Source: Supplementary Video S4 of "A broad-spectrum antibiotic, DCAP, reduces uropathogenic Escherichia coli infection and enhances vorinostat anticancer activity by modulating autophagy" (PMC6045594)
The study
The authors ask whether DCAP, a carbazole-containing broad-spectrum antibiotic, affects autophagy in cultured human cells, and if so at which stage. Autophagy is the recycling pathway in which cytoplasmic material is enclosed in vesicles and broken down after these fuse with lysosomes.

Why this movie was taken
It follows an autophagy receptor over time in living cells given DCAP (10 µM in the matching figure). The cells express SQSTM1 (p62) fused to a red fluorescent protein, delivered by a viral vector about two days before treatment. SQSTM1 links cargo to forming autophagosomes and is itself normally degraded by autophagy. Red shows SQSTM1-RFP. Single panel, widefield live fluorescence; the line is probably U2OS human osteosarcoma, but is not named for this movie. The printed clock runs from 00:00 to 25:00 h over 51 frames (about 30 min apart if evenly spaced); in the matching figure, time 0 is before compound addition. A scale bar is drawn, but its length is not stated for the movie.

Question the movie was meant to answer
Does the amount or distribution of SQSTM1-RFP in the cells change during DCAP treatment, and if so how and when?

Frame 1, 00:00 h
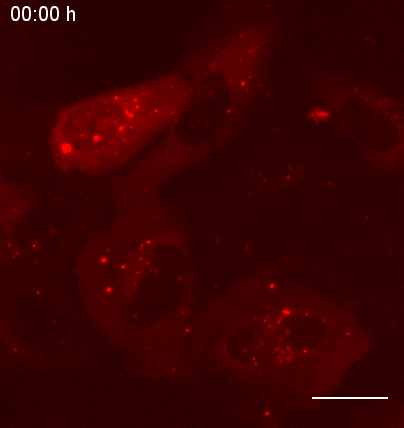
These cells sort cytoplasmic waste through SQSTM1, a receptor that, from other work, binds ubiquitinated cargo, clusters it by self-polymerising, and docks it through LC3 onto the forming autophagosome. Once the autophagosome fuses with lysosomes, receptor and cargo are degraded together, so the SQSTM1 level reflects synthesis minus autophagic clearance. DCAP could shift that balance: faster flux should drain the pool, whereas a block in fusion or lysosomal breakdown should make SQSTM1 pile up in puncta. More puncta alone would not tell which step failed, and viral expression or stress-induced clustering could also raise them.

At baseline, before compound if the clock matches the figure, the cells hold most SQSTM1-RFP as a faint, diffuse cytoplasmic pool that leaves the nuclei darker, plus scattered small puncta. In the two lower cells these gather beside the nucleus, where lysosomes commonly cluster; the right-hand one shows two nuclear profiles. The puncta could be cargo condensates, autophagosomes or lysosomes, since many RFPs stay fluorescent in acid. Expression varies between cells, probably with viral dose: the brightest cell already carries two large bodies, probably aggregates favoured by overexpression, so each cell is best compared with its own start.

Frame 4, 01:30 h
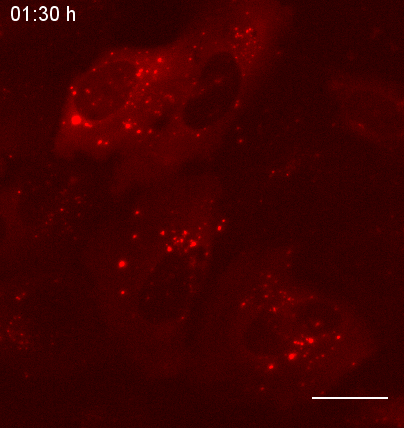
SQSTM1 is collecting into puncta from the first frames after time 0, by the clock soon after DCAP addition. In the upper pair the punctate signal climbs at every time point and roughly doubles by 01:30, with distinct spots beside and around the brightest cell's nucleus and a cluster beyond the far end of its elongated neighbour's nucleus. The lower middle cell packs a denser juxtanuclear group, and the lower-right cell builds several large bodies along the lower side of its two nuclear profiles. Growth this steady could come from recruitment of existing receptor, new synthesis or slower loss.

The haze of the brightest cell dims by about a third over the same time, but this is mostly not receptor emptying into puncta. The cell has flattened and spread, the pair's summed signal does not fall, and the gain in puncta is too small to account for the lost haze.

The puncta rearrange between time points, as expected of mobile vesicles or small condensates. One large body persists beside the bright cell's nucleus; the second is no longer recognisable and may have moved, dispersed or left focus. Faster autophagosome formation and slowed clearance both fit so far: faster flux should later drain the puncta, whereas a block should enlarge and accumulate them.

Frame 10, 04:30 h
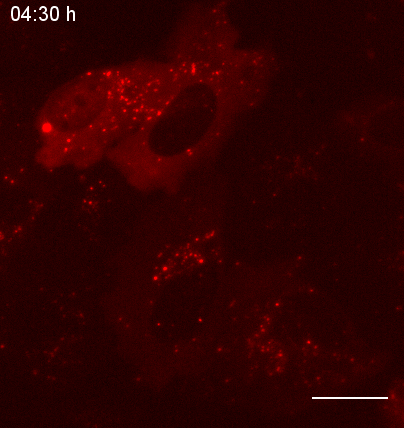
SQSTM1 is being redistributed from a few large bodies into many small puncta. In the brightest cell the puncta first coarsened, with several large bodies beside the nucleus at 02:00 to 02:30. From 03:00 these gave way to dozens of fine spots, now crowded between its nucleus and its neighbour's, and the pair's punctate signal slips back by about a quarter from its 02:30 to 03:00 peak. The lower cells also lose most of their large bodies but keep clusters of smaller puncta beside the nucleus. Large condensates may be breaking up, or being cleared while new autophagosomes form and collect where lysosomes commonly cluster; focus could hide some bodies. One large body in the brightest cell survives throughout, so clearance is not uniform.

The diffuse pool of the upper pair brightens instead of being used up, most clearly in the neighbour. The pair's summed signal rises by roughly 15 to 20% since 01:30, so thickening of the cells cannot be the whole explanation; continued synthesis or slower clearance would produce it. The lower-right cell's haze has faded instead. This mixed response does not yet separate faster flux from a block.

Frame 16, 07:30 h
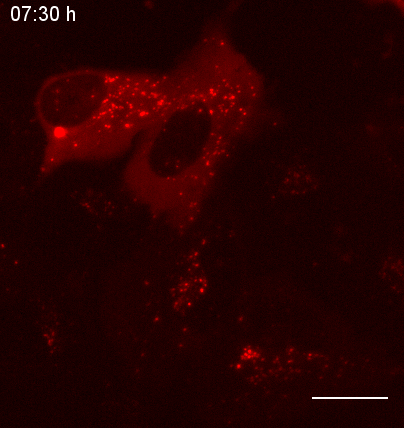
SQSTM1 is accumulating in the upper pair. Their punctate signal climbs by about a third from 04:30 and their summed signal by a fifth, while the lower cells hold their puncta without a clear gain. In the lower-right cell, puncta scattered at 04:30 draw together by about 05:30 and stay clustered, with a dense core by 07:30; the lower middle cell keeps a compact juxtanuclear group. The upper neighbour gains puncta along the side of its nucleus away from its partner, mostly from 06:00. Such gathering would fit dynein-driven transport of autophagosomes or lysosomes toward the cell centre, though neither organelle is labelled.

The large body beside the brightest cell's nucleus has grown modestly, perhaps by absorbing smaller condensates or soluble receptor. That cell's nucleus was about as bright as its cytoplasm at 04:30 and is less than half as bright now: its own haze halves, mostly from 06:00, as the cytoplasm brightens. SQSTM1, known to shuttle, may have been exported or retained in the cytoplasm, or less cytoplasm now overlies the nucleus. The lower cells' haze fades further, even measured against the falling background. Rising signal in the upper pair fits slowed clearance better than efficient flux, but continued viral expression could also supply it.

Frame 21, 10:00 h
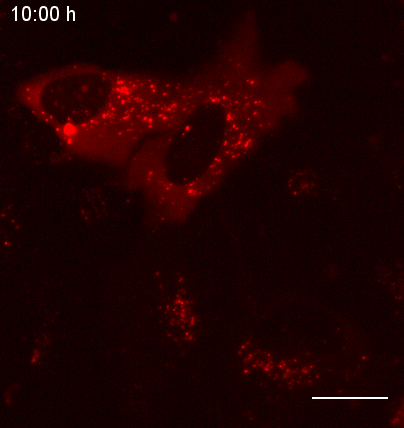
SQSTM1 puncta keep accumulating in the upper pair ten hours in, although the pair's total signal has levelled off since about 08:30. Their punctate signal is about a third higher than at 07:30, so a growing share of the receptor now sits in puncta. In the upper neighbour, the puncta lining the far side and lower end of the nucleus become more numerous and brighter, rather than merging into fewer large ones. As this cell retracts its lower process and spreads away from its partner, the new protrusions contain haze but almost no puncta. Vesicles held near lysosomes would produce this. Continued loading of receptor, with slowed clearance, would raise both number and brightness, but focus also affects apparent brightness.

The brightest cell keeps its crowded puncta and its large body, which has stopped growing noticeably. Its faint nuclear spots could be SQSTM1 nuclear bodies or puncta above or below the nucleus.

The lower middle cell loses most outlying spots and keeps a compact cluster. The lower-right cell's dense core loosens by 08:30 into a juxtanuclear band, so that packing was transient. A block fits better than efficient flux, without identifying the step.

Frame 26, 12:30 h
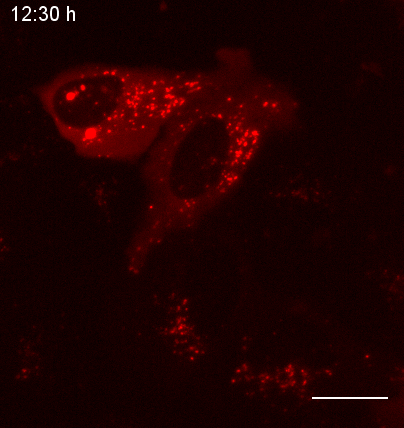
SQSTM1 is still held in puncta, and in the brightest cell a second large body has joined the first. It appears within the nuclear outline at 11:00, already large, and remains through 12:30, when a smaller spot lies close by. Rapid condensation of SQSTM1 inside the nucleus could produce it, but so could a cytoplasmic body moving over or under the nucleus or into focus; its abrupt arrival leaves both open. The older body persists without clear growth.

The upper neighbour gathers its puncta into a dense, coarser group on the nucleus's far side while its haze dims, consistent with recruitment from the soluble pool, though its changing shape could also contribute. Puncta reach the tip of its right-hand protrusion by 10:30 to 11:00 and later enter the lower process, so their earlier exclusion from protrusions was temporary. A row of puncta at 12:00 between the upper cells suggests microtubule transport. The lower cells keep their clusters, so persistence still favours slowed clearance over efficient flux.

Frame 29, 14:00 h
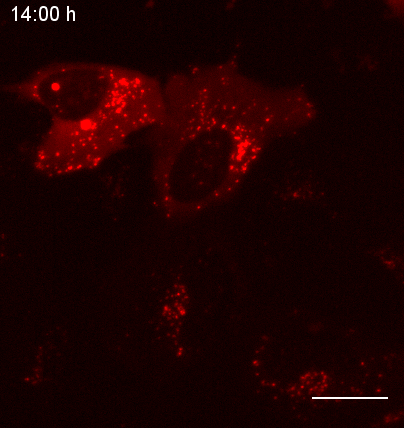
SQSTM1 puncta are moving outward as the upper cells change shape, and the pool still shows no drainage at 14 hours. The brightest cell pushes out a lower lobe that holds mostly haze at 13:00; puncta enter by 13:30 and line its edge by 14:00, while a dense cluster remains beside the nucleus. This lag fits soluble receptor filling the lobe first and vesicles following, probably along microtubules by kinesin. The upper neighbour retracts its lower process and spreads puncta above its nucleus, keeping the dense group on the far side.

The body within the brightest cell's nuclear outline keeps nearly the same position relative to the nucleus as the nucleus shifts, whereas the older body changes position. This favours a nuclear or nucleus-attached body. The smaller spot touches it at 13:00, but the two probably part again: a separate spot lies near the nuclear rim at 13:30, and the body is then no larger than it was before the contact. Persistence still suggests slowed clearance, but replenishment remains possible.

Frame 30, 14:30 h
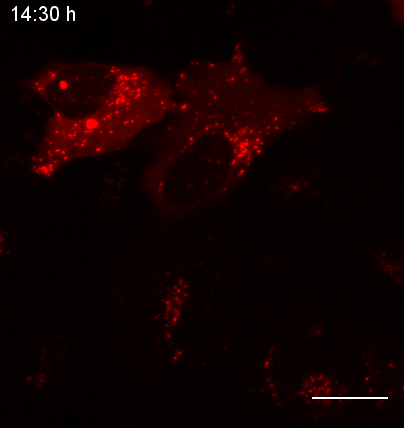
SQSTM1 puncta are collecting at the tips of the upper cells' protrusions, so the outward movement continues without any visible loss of the pool. In the brightest cell, the lower lobe narrows, and the puncta that lined its edge at 14:00 now form a dense knot at its end. In the neighbour, the column above the nucleus thins while puncta appear along the upper margin, in a thin spike and at the right-hand tip. Kinesin-driven transport along microtubules could deliver them, though narrowing of the lobe could also sweep them together. The juxtanuclear groups remain, so only part of the population has moved outward; the brightest cell's group looks finer, through separation of clustered vesicles or a small focus change.

The body within the brightest cell's nuclear outline again shifts with the nucleus, supporting attachment, but the older body moves similarly this time, so the comparison is weaker. The lower cells keep their clusters, and redistribution alone does not separate a block from replenishment.

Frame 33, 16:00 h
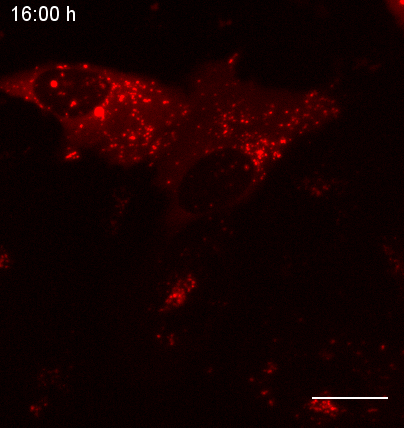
The cells are redistributing their SQSTM1 puncta while the upper pair's punctate pool goes on growing, by about a sixth since 14:30; it is now about five times its starting level. The brightest cell withdraws its lower lobe and spreads toward its neighbour. The puncta at the lobe's tip compact into a short streak that stays at the shrinking end, so this tip collection was at least partly gathered by retraction, not only by outward transport. Other puncta fill the side facing the neighbour, and the dense juxtanuclear group, intact at 15:30, loosens by 16:00. The haze dims as the cell spreads, so thinning may explain it better than clearance.

A second round body sits beside the nuclear one at 15:30 but is no longer recognisable at 16:00. Such brief appearances suggest movement through focus or transient clustering. The older body persists, now against the nuclear rim.

The neighbour spreads puncta along its right-hand protrusion, while the lower cells' clusters tighten. Growth of the punctate pool favours slowed clearance, though continued synthesis could feed it.

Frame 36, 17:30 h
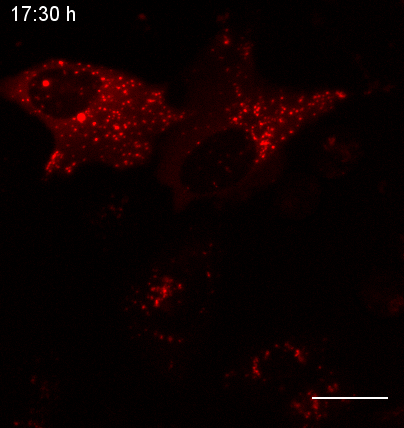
The cells can still round up and apparently divide 17 hours in, carrying SQSTM1 puncta with them. At 17:00 three cells are round in the same frame: the lower-right cell, a dim cell below the neighbour's right-hand protrusion and another dim one farther to the side. The dim cell below the protrusion is two separate faint discs by 17:30, most simply cytokinesis; the visible puncta lie mainly in one daughter, so inheritance looks unequal. The lower-right cell, a sphere with puncta around a dimmer centre at 17:00, spreads by 17:30 with puncta in an arc and a separate cluster, probably two daughters. The third is still a disc at 17:30.

Rounding reveals diffuse SQSTM1 in these cells, so the lower cells' earlier fading reflected flatness at least partly, not necessarily clearance. Division could also dilute the receptor per cell.

The brightest cell disperses its puncta through its body, re-extends its lower lobe and fills the tip with puncta. Its older large body is shrinking, to roughly two thirds of its 16:00 area, whereas the nuclear one changes little; material may be leaving or being cleared, or the body may be moving out of focus. The neighbour's puncta enter its growing upper protrusion, lagging behind the haze. Persistent puncta still fit slowed clearance, with replenishment possible.

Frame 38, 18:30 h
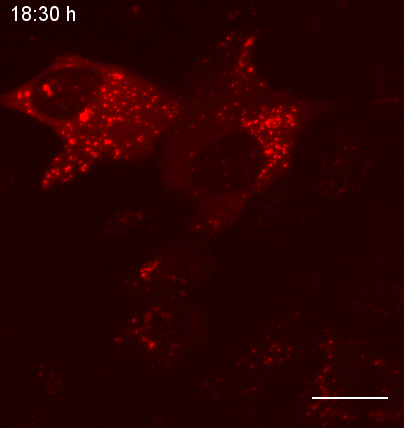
The lower middle cell now rounds up and apparently divides within an hour, so DCAP-treated cells still complete mitosis at 18 hours while carrying their SQSTM1 puncta. At 18:00 it is a compact sphere with puncta in an arc around a dark centre, probably the chromosome and spindle region that excludes vesicles. By 18:30 the puncta form two groups, the lower one curving around what looks like a new nucleus. The lower-right cell's puncta also separate into two groups, strengthening the earlier suspicion of division there. Partition between daughters lowers SQSTM1 per cell without degradation.

The neighbour retracts its right-hand protrusion, packing puncta beside its nucleus, and extends a lower process that fills with haze before puncta arrive, repeating the earlier lag. The brightest cell lengthens its lobe, and its puncta look coarser, by clustering or focus. A small spot again touches its nuclear body. Background rises everywhere at 18:30, so brighter haze is not evidence of accumulation; persistent puncta still favour slowed clearance.

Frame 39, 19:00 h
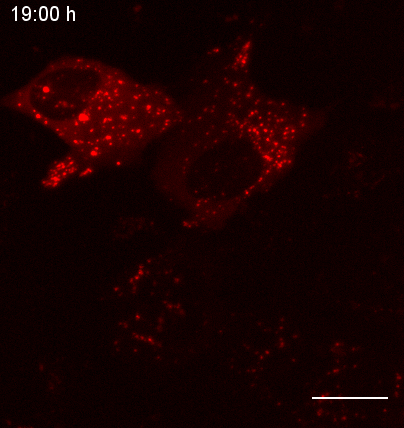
The upper neighbour is dispersing its SQSTM1 puncta rather than degrading them. Its dense group beside the nucleus loosens into separately visible spots, while a row follows the nuclear margin toward the lower process, where more puncta now sit. This supports the haze-first, puncta-later order there and suggests movement along microtubules. Because the tight group separates so readily within 30 minutes, much of it was probably clustered vesicles or small condensates, not one fused aggregate. Puncta also pack into the upper protrusion's tip.

The brightest cell's lower lobe narrows and its puncta crowd together, again consistent with gathering by retraction. Both large bodies persist, but the small spot touching the nuclear one is gone; fusion, separation or focus could explain this.

The puncta of the lower middle and lower-right cells spread into looser arcs and groups, as expected if the daughters are flattening after division. The raised background at 18:30 has subsided, so it was transient. Retained puncta still favour slowed clearance, without excluding replenishment.

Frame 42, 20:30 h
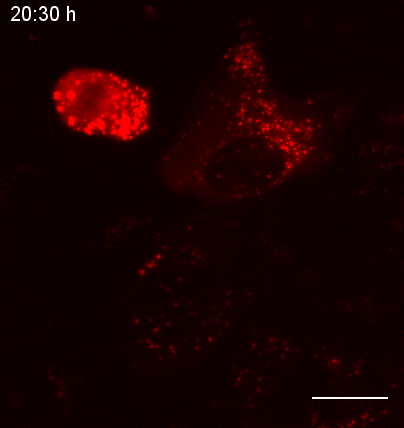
The brightest cell abruptly rounds up between 20:00 and 20:30, probably entering mitosis, although contraction before detachment or death would look similar. It had first drawn its lower lobe back into the body, carrying the puncta along. It then loses its remaining processes and its contact with the neighbour, and packs its puncta mostly into the half nearest that neighbour. Its sharp nuclear outline gives way to a blurred, smaller dark zone, as expected if the nuclear envelope has broken down and soluble SQSTM1 has mixed in, though overlying cytoplasm could also blur it. The older large body had already shrunk to about half its 16:00 area by 20:00, so the round bodies now seen cannot be matched to earlier ones. The cell's area halves while its summed signal stays within a few per cent, so the sudden brightening reflects a thicker cell and overlapping puncta, not new SQSTM1.

The neighbour withdraws its lower process and fills its upper protrusion with puncta, leaving its lower-left cytoplasm mostly haze. The lower middle cell's puncta spread farther apart, consistent with flattening daughters. The upper cells' SQSTM1 shows no drainage, so slowed clearance remains favoured.

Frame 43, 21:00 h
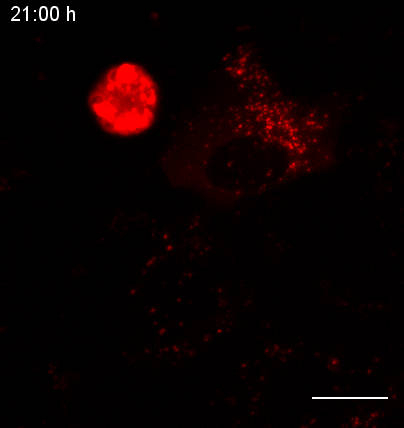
The brightest cell completes its rounding into a compact sphere within 30 minutes, which still fits mitosis best. Its SQSTM1 puncta and bodies now merge into a few masses around the rim, leaving a dimmer centre where the chromosomes and spindle would exclude vesicles. The clear dark nuclear zone is gone, and diffuse SQSTM1 fills the middle, as envelope breakdown would allow, though cytoplasm above and below would also contribute. No blebs or fragments are visible, but early death or detachment remains possible until the cell divides or re-spreads. The masses are probably crowded, overlapping puncta in a thick, overexposed cell, so neither fusion nor a rise in SQSTM1 can be inferred.

The neighbour thins the puncta in its upper protrusion and spreads others toward its right-hand margin, while its lower-left cytoplasm stays mostly haze. In the lower middle cell, the short row of puncta breaks into separate spots, so it was a transient alignment. SQSTM1 remains undrained at 21 hours, which still favours slowed clearance without excluding replenishment.

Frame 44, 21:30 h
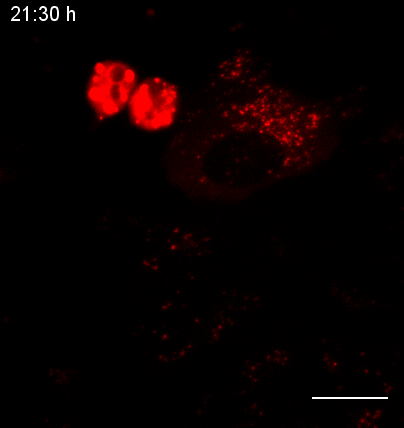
The brightest cell has divided, which confirms mitosis over the death or detachment I had left open: the single sphere at 21:00 has become two touching, rounded daughters. Rounding to separation took about an hour to an hour and a half, an ordinary pace for human cells, so DCAP does not block spindle function or cytokinesis here.

Both daughters inherit abundant haze and dense SQSTM1 masses, and each carries close to half of the summed signal, although overexposed pixels limit the precision. The daughter farther from the neighbour carries several discrete round bodies, whereas the other has two broad masses plus fine puncta along the side facing the neighbour. These masses may be crowded puncta rather than the mother's large bodies, which cannot be followed through mitosis. Two dark zones in the far daughter may be a lobed, re-forming nucleus excluding SQSTM1, or vacuoles; the other's dimmer zone is less defined.

The neighbour keeps its puncta mainly above its nucleus. The pair of daughters together holds about as much SQSTM1 as the mother did before rounding, so it is being shared out, not drained, and slowed clearance remains favoured.

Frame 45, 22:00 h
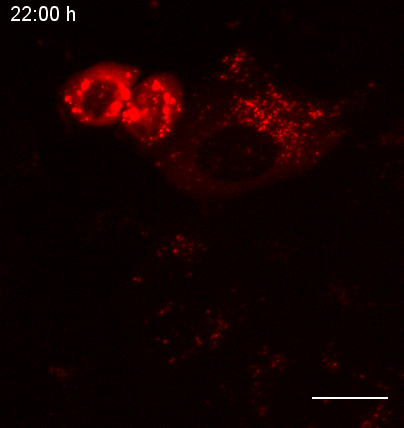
The two daughters are re-spreading into interphase cells, and their flattening resolves the broad SQSTM1 masses into many separate round bodies and puncta. Much of the apparent merging during mitosis was therefore overlap in a thick cell, and the drop in brightness fits thinning better than degradation within 30 minutes.

The far daughter now shows one large, dark nucleus ringed by puncta, so the two dark zones at 21:30 were probably lobes of a re-forming nucleus, though transient vacuoles remain possible. Its re-formed envelope appears to keep most SQSTM1 out. Only small spots lie within that outline, so if the mother's large body was nuclear, it was probably released into the cytoplasm at envelope breakdown. The sister's nucleus is less clear; its puncta form an arc facing the neighbour.

Both daughters hold large bodies against their shared contact, perhaps where organelles regroup after cytokinesis. The neighbour keeps its puncta above its nucleus. SQSTM1 bodies outlasting division still favour slowed clearance.

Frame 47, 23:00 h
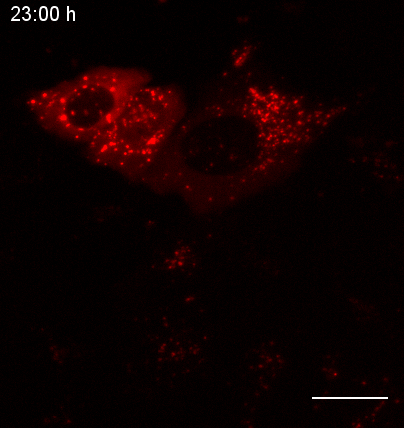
The daughters keep flattening into interphase shape, and their SQSTM1 returns to a mostly fine, dispersed pattern without obvious clearance. The large masses against their shared contact, still partly present at 22:30, separate into many smaller spots by 23:00, so they were probably mostly clusters rather than solid aggregates. Thinning explains the dimmer haze at least as well as degradation.

The far daughter draws out a pointed process carrying several round bodies to its tip, while its opposite, upper lobe stays mostly haze. Its nucleus remains dark, with a few spots inside the outline in every frame: re-formed nuclear bodies, or puncta lying above or below. The sister's arc breaks up, and puncta spread into its widening lower margin.

The neighbour's lower lobe again fills with haze before a few puncta enter, while its upper-protrusion puncta compact into a streak. The lower middle cell's scattered puncta now form two clusters, consistent with daughters each regathering vesicles. Slowed clearance remains favoured; replenishment is not excluded.

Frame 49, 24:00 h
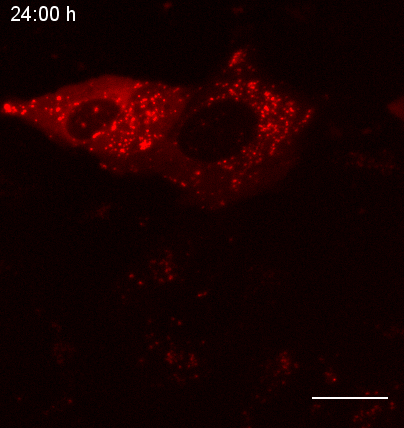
The daughters have resumed interphase movement, and SQSTM1 puncta follow their changing shape without visible drainage at 24 hours. The far daughter extends its pointed process further; at 23:30 haze reaches beyond the leading puncta, and by 24:00 puncta pack the tip into a bright knot. This repeats the haze-first order during extension, so outward transport, probably along microtubules, explains this knot better than gathering by retraction.

Its nucleus is briefly indented at 23:30, then oval again, and two discrete round spots stand out inside it at 24:00. They could be re-formed nuclear SQSTM1 bodies, though puncta above or below remain possible. The sister's large body near the neighbour looks broken into finer spots at 23:30 and dense again at 24:00, which suggests reversible clustering or focus.

The neighbour shortens its right-hand protrusion and moves puncta around both ends of its nucleus, progressively filling the previously hazy lower lobe. The lower cells keep their clusters. Persistence still favours slowed clearance, without excluding replenishment.

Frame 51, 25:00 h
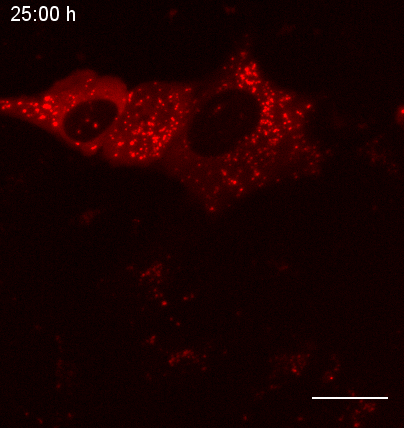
The upper cells end the 25 hours still holding SQSTM1 in abundant mobile puncta, with no visible drainage. The sister's large body near the neighbour separates into discrete spots by 24:30 and stays dispersed, which supports a reversible cluster rather than a solid aggregate. The far daughter's tip knot loosens along its process while large puncta gather at the base; its true tip has probably passed out of view. Its upper cytoplasm bulges but stays mostly haze. Two or three round spots remain within its nuclear outline at each time, now favouring re-formed nuclear bodies over chance overlap.

The neighbour draws its upper puncta back into a dense group above its nucleus and spreads others into its lower and right-hand margins.

Across the movie, the upper pair accumulates SQSTM1: the summed signal rises by roughly half in the first eight to nine hours, and the punctate signal about fivefold by 16 hours, then holds through division. The lower cells differ. Their haze fades early, their puncta do not build up lastingly, and the lower-right lineage ends with about half its 17:30 punctate signal, partly perhaps because some puncta leave the field. Slowed clearance, probably at a late step, fits the upper pair best, but without an SQSTM1 control or a lysosomal marker, continued viral expression remains possible.

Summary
SQSTM1 gathers ubiquitinated cargo into clusters, docks it onto autophagosomes and is normally degraded with it in lysosomes. At 00:00 these cells hold mostly diffuse SQSTM1, a few large bodies and scattered puncta. Puncta build up steadily from the first frames; large bodies peak at 02:00 to 02:30, and many fine puncta have replaced most of them by 04:30. In the upper, brighter pair the summed signal rises by roughly half until about 08:30 and then levels off, while the punctate signal keeps rising until about 16:00, to some five times its start. The brightest cell's nucleus darkens between 04:30 and 07:30. In the lower cells the haze fades over the first nine hours and puncta cluster without lasting gain. From 13:00 to 19:00 puncta redistribute as the upper cells extend and retract protrusions. Three dimmer cells are round at 17:00 and another at 18:00; some apparently divide. The brightest cell rounds up at 20:30 and is two daughters by 21:30, sharing its SQSTM1 about equally with no net loss. As they flatten until 25:00, most large masses resolve into smaller puncta. Slowed late clearance with continued synthesis fits best.

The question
Largely answered for these few cells, not for the cause. Distribution changes in all of them: SQSTM1 goes from mostly diffuse with few puncta to more numerous puncta, with the punctate signal about doubled by 01:30 in the upper pair and about five times its start by 16:00, then steady to 25:00. Haze still holds most of the receptor. Amount rises by roughly half in the upper pair by about 08:30. It does not rise in the lower cells, whose haze fades and whose lower-right lineage loses about half its punctate signal after 17:30, perhaps through division, movement out of the field or clearance. The surge at 20:30 to 21:30 is rounding, since the cell's summed signal barely changes. Accumulation in the upper pair favours slowed clearance over faster flux, but viral expression could feed it. There is no SQSTM1 control movie. In the companion LC3-RFP movies, DMSO-treated cells stay mostly diffuse with sparse puncta over 13:45, whereas with DCAP the LC3 punctate signal rises about fourfold by 07:05; this suggests a drug effect on the pathway but, like this movie, does not identify the stage.

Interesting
1. SQSTM1 puncta often enter new protrusions after the haze (10:00, 13:00, 23:30), then pack the tips. Soluble receptor may diffuse in first, with vesicles following on microtubules. The order is fairly sure, the mechanism a guess. Fast imaging with labelled microtubules, LC3 and LAMP1, with and without nocodazole, would test it.

2. The broad SQSTM1 masses seen in mitosis mostly separate within about two hours, with no loss of summed signal. Many may be crowded vesicles rather than solid aggregates. By contrast, the brightest cell's old large body shrank to about half its area between 16:00 and 20:00 while small puncta stayed abundant. I am moderately sure, since cell thickness, focus and overexposure contribute. Confocal stacks, photobleaching recovery and correlative electron microscopy would separate these, and LAMP1 would show any lysosomal content.

3. A large body stays within the brightest cell's nuclear outline from 11:00 to 20:00, and spots sit inside one daughter's nucleus at 25:00. These could be nuclear SQSTM1 condensates, which in other work gather proteasomes and ubiquitinated nuclear proteins (PMC12751070), re-forming after division. Confidence is low to moderate in widefield. Confocal sections with lamin and ubiquitin labels, plus nuclear-localisation mutants, would test this.

